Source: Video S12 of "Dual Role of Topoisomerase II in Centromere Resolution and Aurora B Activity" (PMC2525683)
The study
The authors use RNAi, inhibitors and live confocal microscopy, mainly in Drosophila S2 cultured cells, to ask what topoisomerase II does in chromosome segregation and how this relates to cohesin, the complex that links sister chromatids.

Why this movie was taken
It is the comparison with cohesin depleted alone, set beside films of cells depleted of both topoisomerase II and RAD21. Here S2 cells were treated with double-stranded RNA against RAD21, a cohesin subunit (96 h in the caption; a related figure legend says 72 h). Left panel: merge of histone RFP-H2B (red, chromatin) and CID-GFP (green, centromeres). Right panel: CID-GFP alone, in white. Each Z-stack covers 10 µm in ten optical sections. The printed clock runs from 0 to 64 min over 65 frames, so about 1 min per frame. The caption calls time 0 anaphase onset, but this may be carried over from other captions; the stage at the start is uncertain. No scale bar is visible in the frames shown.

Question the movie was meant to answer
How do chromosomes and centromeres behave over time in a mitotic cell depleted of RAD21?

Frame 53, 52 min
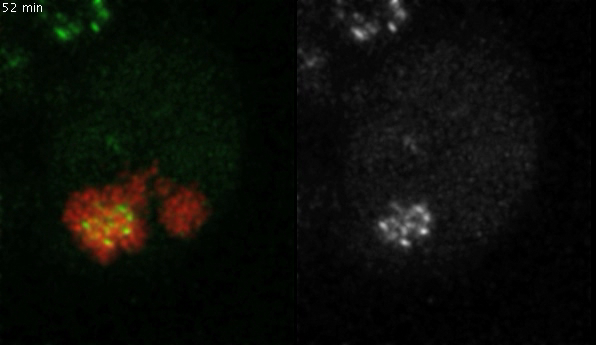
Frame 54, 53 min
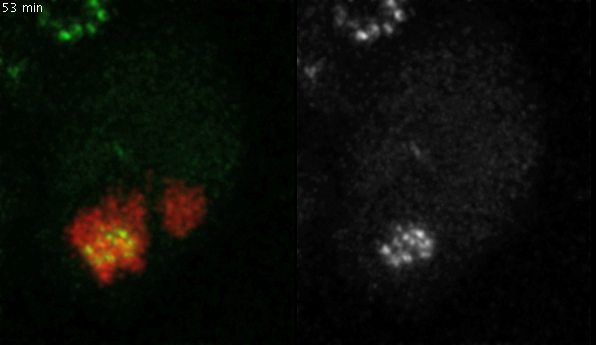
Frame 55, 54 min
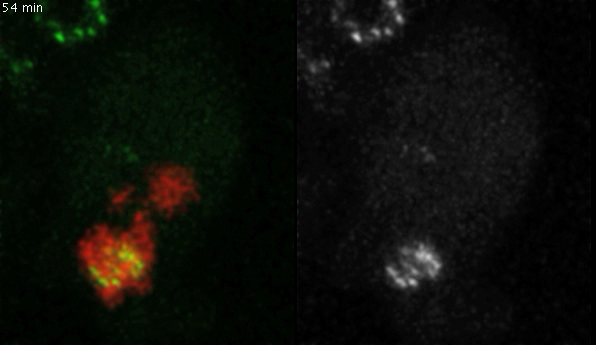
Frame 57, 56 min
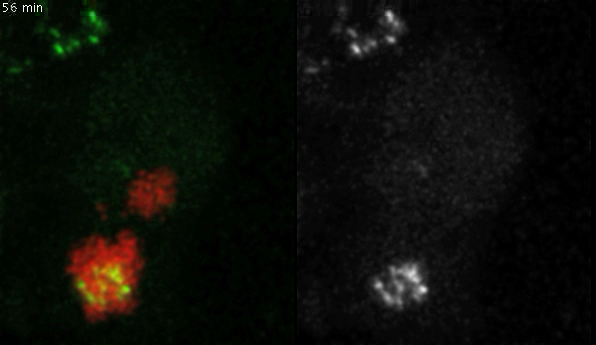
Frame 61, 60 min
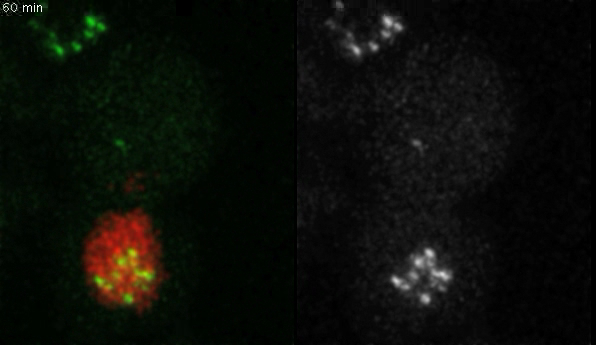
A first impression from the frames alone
All visible centromeres go to one side, yet the cell elongates and forms a waist. Seen: after about 48 min of disorder the CID foci tighten and move to one side. The cell then lengthens and a waist persists from frame 58, with no H2B-associated centromere set in the far lobe. Known: cohesin loss is expected to part sisters early, so chromatids can go to either pole at random. A near-total bias to one side is not the simplest outcome of independent sorting. Inference: the chromosomes were already captured by one pole, or the cell slipped out of mitosis while they were there. Either would mean one-sided inheritance, one polyploid and one nearly anucleate daughter. A set outside the imaged depth is not excluded.

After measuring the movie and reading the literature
Chromosomes enter one half while cell pinches
In the one filmed fly cell lacking the cohesin subunit RAD21, nearly all visible chromosomes and centromeres moved into one half as the cell lengthened and pinched, leaving the other half almost empty of DNA; the paper's Figure S5E already shows this event with the cell outlined, but its legend does not discuss it.

This is one cell: 1 of 1 RAD21-only film available, out of ten the authors recorded. The tests that would give a mechanism, live tubulin, a centrosome marker and cyclin B, cannot be run on it.

When a dividing fly cell loses cohesin, sister chromatids are no longer tied together, and one expects them to scatter to both spindle ends. Here nearly all visible ones end on one side.

The observation holds. The centromeres sit in the middle of a chromosome rosette, tighten from frame 50 and move down as the cell lengthens. From frame 55, 9-13 bright centromere spots lie below and none, or once one, above. In frames 58-63 under 2% of bright centromere signal lies in the upper lobe, whose cytoplasm is as bright as below. The waist narrows to 54 pixels, but full separation is not seen.

The same measurement splits the centromeres into two sets in the control, TOPO II and one double-depleted film (S11 by eye).

Some results speak against a clean claim. Resolved centromere spots fall from 16-23 to 8-13, as if they merged or some left. Total centromere signal falls only to 0.75 and H2B to 0.80, mostly before the waist, which favours merging but leaves room for a loss of up to a quarter. A faint green speck with slightly raised red lies in the far lobe: an empty pole or a small chromosome piece are both possible.

The centromeres' lead over the chromosome mass grows from between -5 and +1 pixels before exit to between +4 and +13 during it, as in one half of an anaphase. I favour capture by one pole, or one side of a lopsided spindle, followed by an off-centre furrow (about 50%). That is inference; slippage out of mitosis is the main rival and may act together with it.

The timing needs care. Figure S5E prints this film at 15 s per frame, so '48 minutes' may be about 12.

Figure S5E also outlines this cell with its one-sided centromeres and waist, though the legend says only that cells eventually exit mitosis. The nearest independent paper opened, on Rad21 cut in fly embryos, has abrupt exit too, but chromatids mostly reach opposite poles. Furrowing from a one-poled spindle is known in HeLa cells. So the event is real and uncommented in the passages read, but already printed; only its measurement is added.

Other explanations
1. Slippage while chromosomes lay on one side, with passive relocation (about 25%). For: the paper says these cells fail to inactivate the checkpoint and exit late. Against: centromeres come to lead the mass and a waist forms. It can coexist with one-pole capture; cyclin B was not imaged live.
2. A second chromosome set outside the 10 um stack, or partial loss from it (about 15%). For: from the Figure S5E bar I estimate about 0.13 um per px, so a cell about 29 um wide, though the bar may be wrong (a check plus arithmetic); objects fade from and enter view; foci count falls from 16-23 to 8-13. Against: CID and H2B fall only to 0.75 and 0.80; far-lobe cytoplasm is in view.
3. Two overlapping cells (about 4%). Against: one outline deforms continuously and the authors outline one cell.
4. Chance under independent random sorting (under 5%). Taking 20 independent foci, 2 x 0.5^20 is about 2e-6; independence is not established, so only that simple model is rejected, in this cell.

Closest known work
Nearest for the event: PMC2525683 (source; opened, passages and figures), same cell, one-sidedness drawn but not stated.
Nearest independent: PMC2258333 (opened, passages): TEV cleavage of Rad21 in fly embryos. Same: no plate, transient arrest, abrupt exit after about 20 min with furrowing. Differs: chromatids mostly go to opposite poles, reorient and move between poles, and equatorial ones are cut by the furrow; no all-to-one-side exit in the passages read.
PMC6168270 (opened, passages): graded cohesin loss in flies; delay, lagging chromatids, bridges; abstract speaks of random segregation.
PMC5171793 (opened, passages): Naa50/San depletion in S2 cells, single chromatids oscillating.
PMC3672163 (opened, passages): drug-induced monopolar cytokinesis in HeLa with polarised furrow.
Vass et al. 2003, cited in PMC2258333, was not returned by search and not read.
Left as new: only the wording and measurement of one-sided exit in one cell.

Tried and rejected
Waist mask before f55: locked onto the lower cell edge, discarded. A check foci count included noise; replaced by on-chromatin count. The automatic search for the faint upper focus was sometimes caught by the chromatin edge, so its track and red value are approximate. My earlier wording that the speck has no H2B is withdrawn, because red there is above the lobe median. No duplicated frames (minimum difference 3.2, median 4.2); at most one saturated pixel in one frame. H2B in f64-65 not used: foreign object. The split measure finds two sets in S1, S10 and S4.

